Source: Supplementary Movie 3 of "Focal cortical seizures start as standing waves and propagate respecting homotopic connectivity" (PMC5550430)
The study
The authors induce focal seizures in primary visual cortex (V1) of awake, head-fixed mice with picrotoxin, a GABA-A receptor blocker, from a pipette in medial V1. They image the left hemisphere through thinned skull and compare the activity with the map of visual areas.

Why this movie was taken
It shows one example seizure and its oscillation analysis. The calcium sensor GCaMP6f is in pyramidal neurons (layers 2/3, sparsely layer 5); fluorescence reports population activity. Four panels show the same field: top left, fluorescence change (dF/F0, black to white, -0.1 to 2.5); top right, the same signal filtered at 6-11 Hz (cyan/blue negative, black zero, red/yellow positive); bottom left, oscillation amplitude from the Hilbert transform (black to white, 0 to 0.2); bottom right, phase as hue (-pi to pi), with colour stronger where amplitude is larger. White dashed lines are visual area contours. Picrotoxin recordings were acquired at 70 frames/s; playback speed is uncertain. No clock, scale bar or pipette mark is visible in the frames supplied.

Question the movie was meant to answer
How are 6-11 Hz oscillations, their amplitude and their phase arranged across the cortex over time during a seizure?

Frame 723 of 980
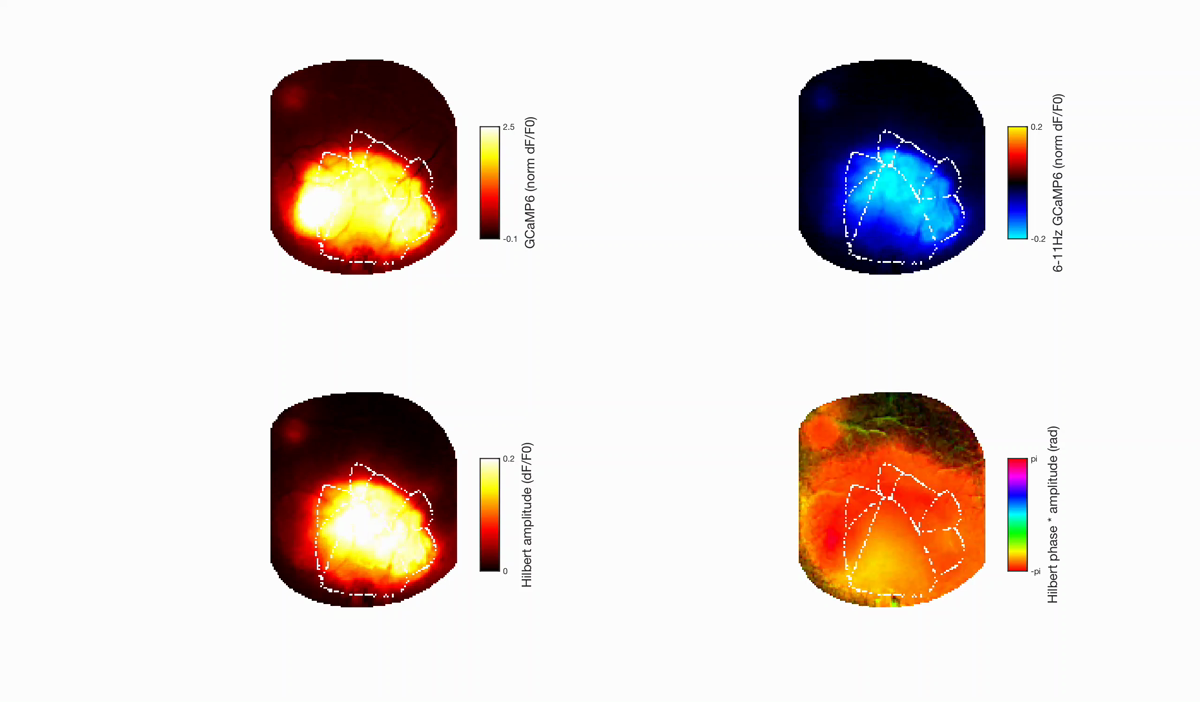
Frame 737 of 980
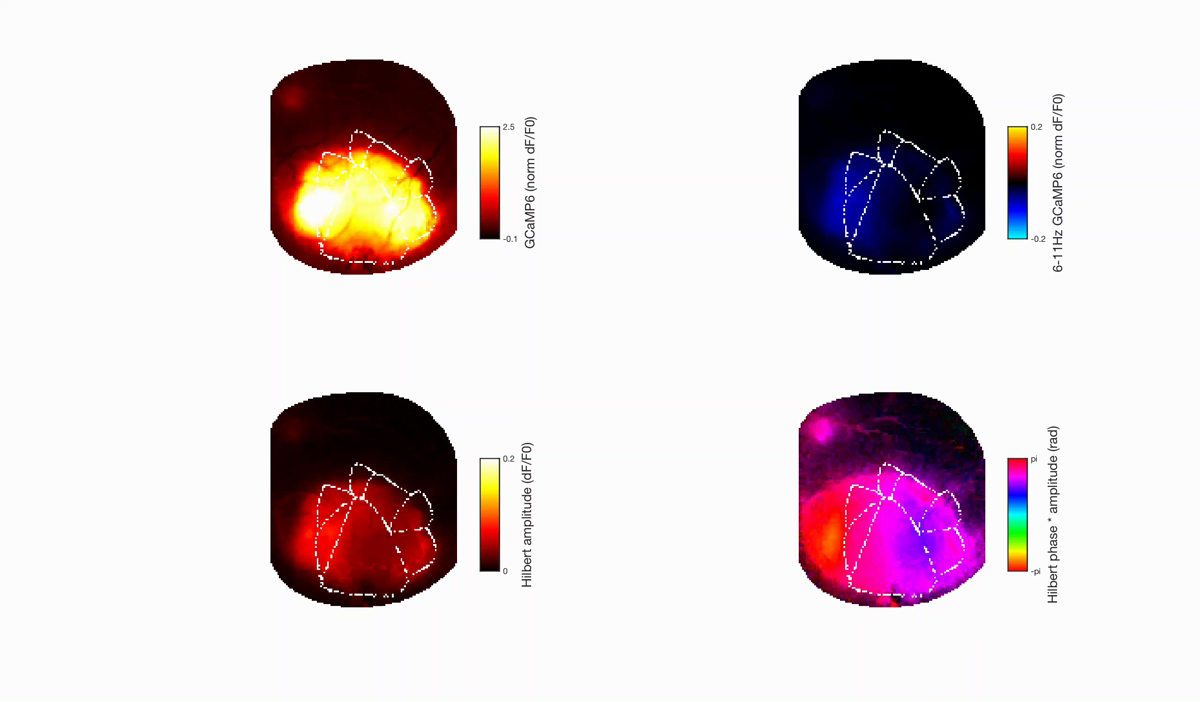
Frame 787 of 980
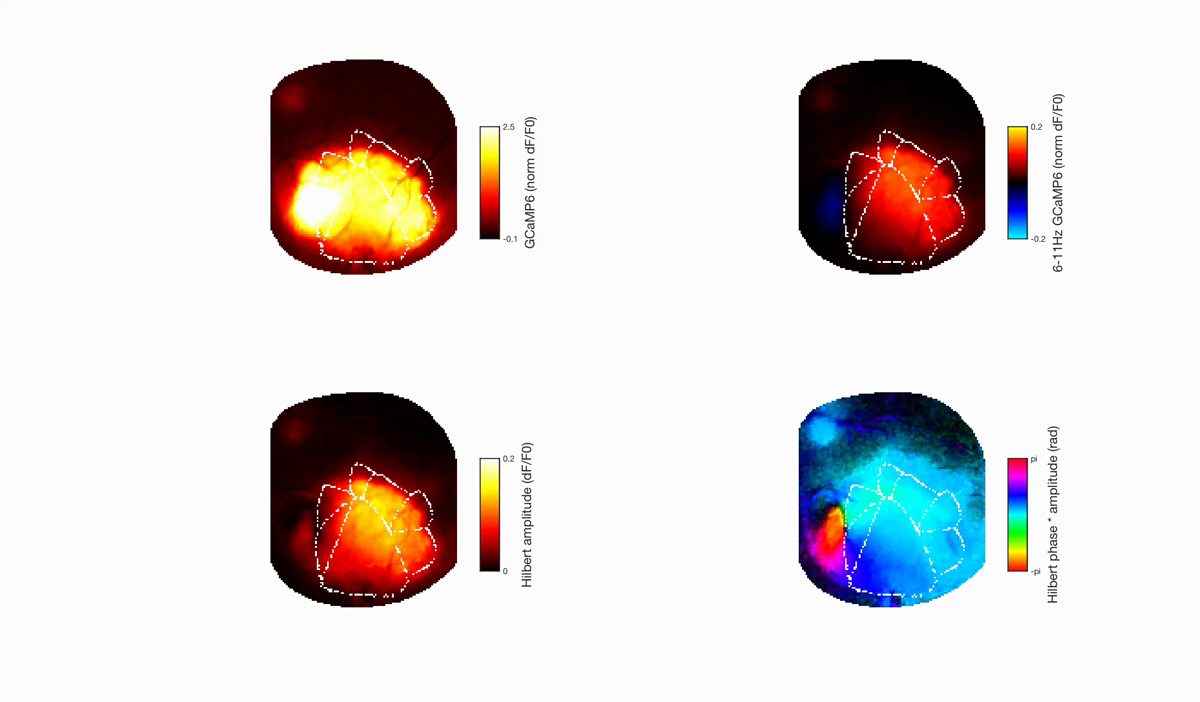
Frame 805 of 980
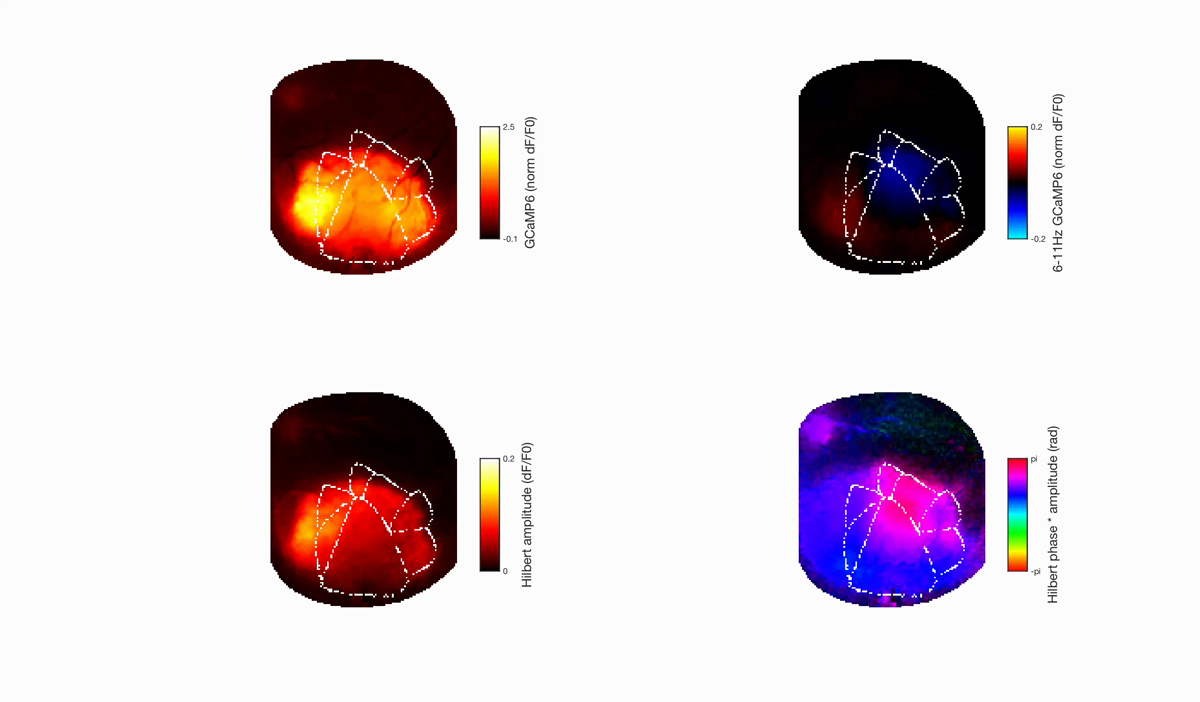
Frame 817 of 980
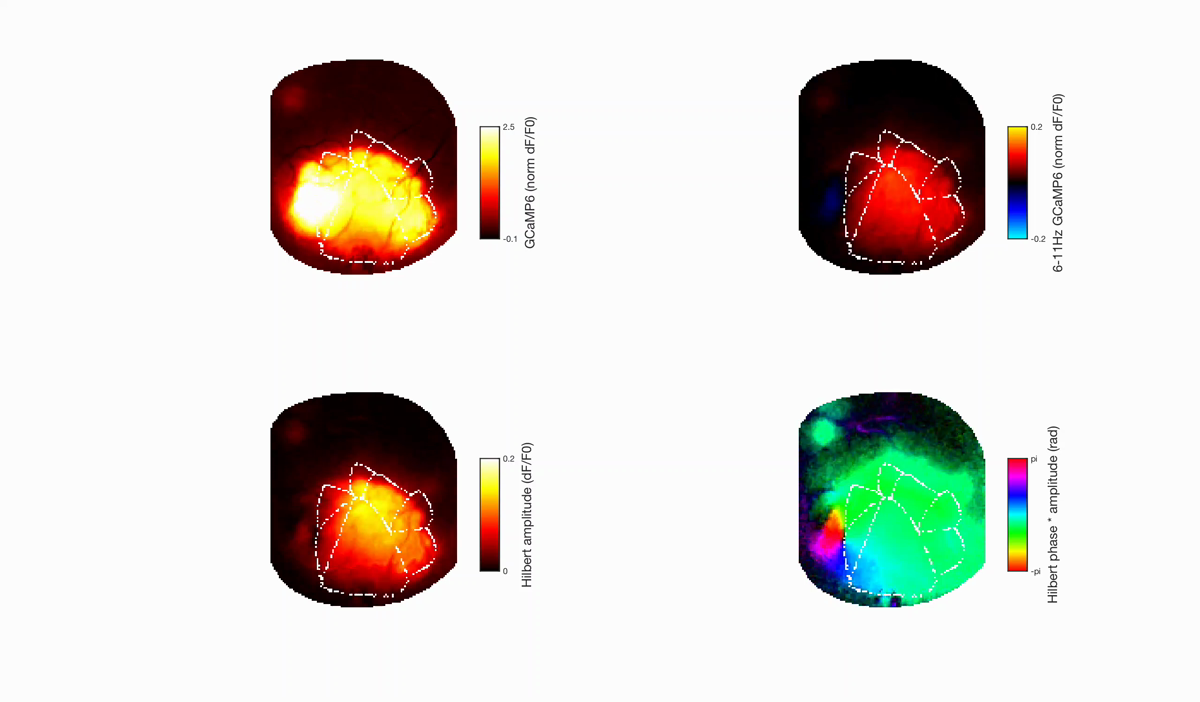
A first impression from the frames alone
The far-anterior patch keeps V1's phase while the nearer medial flank departs from it. Seen: in frames 755, 783, 811 and 817 the small anterior patch has nearly the phase of V1, while the medial flank, which lies closer to V1, is far from that phase, up to about half a cycle. The cortex between them oscillates more weakly. Inference: the patch is probably driven by V1 or its visual partners, or shares a subcortical driver with them, and is not reached by spread through the flank hotspot. Earlier notes described the patch following V1 but did not use the flank's departure as a test of route. Caveat: the flank's calcium is at the display ceiling with small swings, so its phase is weak evidence; an optical ghost of V1 could also match V1's phase, although the patch strengthens late, when V1 does not.

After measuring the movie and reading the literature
Distant frontal spot keeps the visual seizure's rhythm
In one seizure that began in mouse visual cortex (1 of 1 in which it could be tested), a small spot far in front of visual cortex kept beating with it at about 9 Hz, while the strongly active strip beside visual cortex slipped to about 7 Hz; the contrast was not seen in seven other seizures measured, and what drives the spot was not tested.

What would settle the cause could not be done here: no raw data, no reflectance control, no silencing. In seven other seizures measured in Movie 2 the contrast was absent, and in 21 of 21 windows the flank followed V1 better than the front site did. In the four from the same-looking mouse, neither flank nor spot had been recruited, so they could not test it; the other three are weak tests. The claim therefore rests on one seizure.

In that seizure the observation is clear. A picrotoxin focus in V1 has spread, and late on the medial flank glows brighter than the focus. For frames 737-817 a small spot far in front stays locked to mid-V1 (R=0.95) while the flank does not (0.26); both had been locked before. The flank is not in antiphase. It slips through about 2.7 cycles. Taking file frames as 70 Hz camera frames, V1, RL and the spot run at about 9.2 Hz and the flank at 6.9 Hz, after sharing 7.6 Hz.

Light in V1's phase surrounds the spot at half its strength. With that surround subtracted, the spot's own signal has coherence 0.97 with V1, 0.98 with RL and 0.37 with the flank. A ghost of V1 is unlikely, because the spot grows after V1 has reached plateau and in Supplementary Fig. 5d becomes strong when V1 is dimmer. A ghost of late-recruited RL remains possible.

So the flank hotspot did not pace the spot in this window. What did is inferred. The best-matching pixels centre near AM and RL, where M2-projecting cells receive V1 axons (PMC10203190). Other visual areas match almost as well, the lag is shorter than a frame, and a shared thalamic source would look the same.

Some results go against the reader's wider inference. The spot's slow rise comes late, together with the flank's and RL's, and the spot was absent in four of four seizures where the flank stayed quiet. First recruitment through medial cortex is thus not excluded. After frame 819 the spot leaves V1 and nears the flank's phase as the seizure stops.

The paper plots this event in Supplementary Fig. 8e,f as a spiral wave and says late patterns become complex. It does not discuss the spot or the frequency split in the text read. The nearest other paper opened, PMC11737237, shows seizure spread from sensory to secondary motor cortex. Left as new is one example of a remote spot staying entrained while a nearer region detunes.

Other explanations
1) Shared thalamic or other subcortical drive (about 25%). For: near-zero lag. Untested; the 3 ms lag is below one 14 ms frame, so direction cannot be read. The authors leave cortical against thalamic open for higher visual areas.
2) Optical ghost or glare (about 12%). For: in-phase annulus at half amplitude, itself 0.88 coherent with the excess. Against: compact peak; excess/V1 ratio rises from about 0.05 to 0.10; no peak in 4 of 4 mouse-a seizures with large V1 activity (events are normalised to their own maximum, so strengths cannot be compared); in Supp. Fig. 5d the spot is faint while V1 is bright and strong when V1 is dimmer. A ghost of late-recruited RL is harder to exclude.
3) Flank as pacemaker of the patch in 737-817 (under 5%): coherence 0.37, different frequency. Slow spread through the medial strip stays open.
4) Movement, blood or vessel signal (about 8%). For: vessel texture in anterior cortex; no reflectance control in Methods. Against: round spot, 9 Hz locked to V1.
5) Filter ringing: unlikely in 737-817, where swings are sustained; may explain the drift after 819.

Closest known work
Nearest: PMC5550430 (source, opened) plots the same phase maps as a spiral wave. Left as new: the frequency split and the use of the spot's phase against the flank's, in 1 seizure.
PMC11737237 (opened): 4-AP seizure from S1 spreads through the S1-M2 network in widefield calcium imaging, one mouse; M2 ablation delays spread. Same kind (remote frontal node from a sensory focus); different focus, and in the passages read no comparison with a nearer detuned region.
PMC10203190 (opened): V1 axons onto M2-projecting cells; anatomy only.
PMC12894671 (opened): 5-Hz bouts co-occur in V1 and retrosplenial cortex, about 18 ms lag; coupled, not broken away, no seizure.
PMC5223162 (not opened, search entry): interictal spikes in mouse visual cortex affect connected areas.
Other hits of the eight searches (24-26, 29-31, 35, 36) not opened.

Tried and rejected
Fixed antiphase flank: rejected, it drifts through all phases. Display ceiling as main cause: rejected, Hilbert amplitude 0.069 on a 0-0.2 scale; that those panels come from unclipped data is inferred from Methods. Patch wholly glare: not supported after annulus subtraction. Adding the flank to V1 raises R2 for the excess only from 0.94 to 0.97; flank alone 0.14. For the unsubtracted patch the gain is larger, 0.83 to 0.95, so some flank-like signal is present at the patch, perhaps scattered light. Replication in Movie 2: failed, 0 of 7 measured seizures, 21 of 21 windows in the other direction. Movie 3 is not one of Movie 2's four mouse-a events: the best V1 correlation was 0.80, but that event's flank stays dark. Not run: time-shift surrogates (near-periodic signals stay locked when shifted), the other 5 seizures of Movie 2, Movie 1. No measured scale; distances are by eye only. Failed scripts 21 and 27 were rerun.

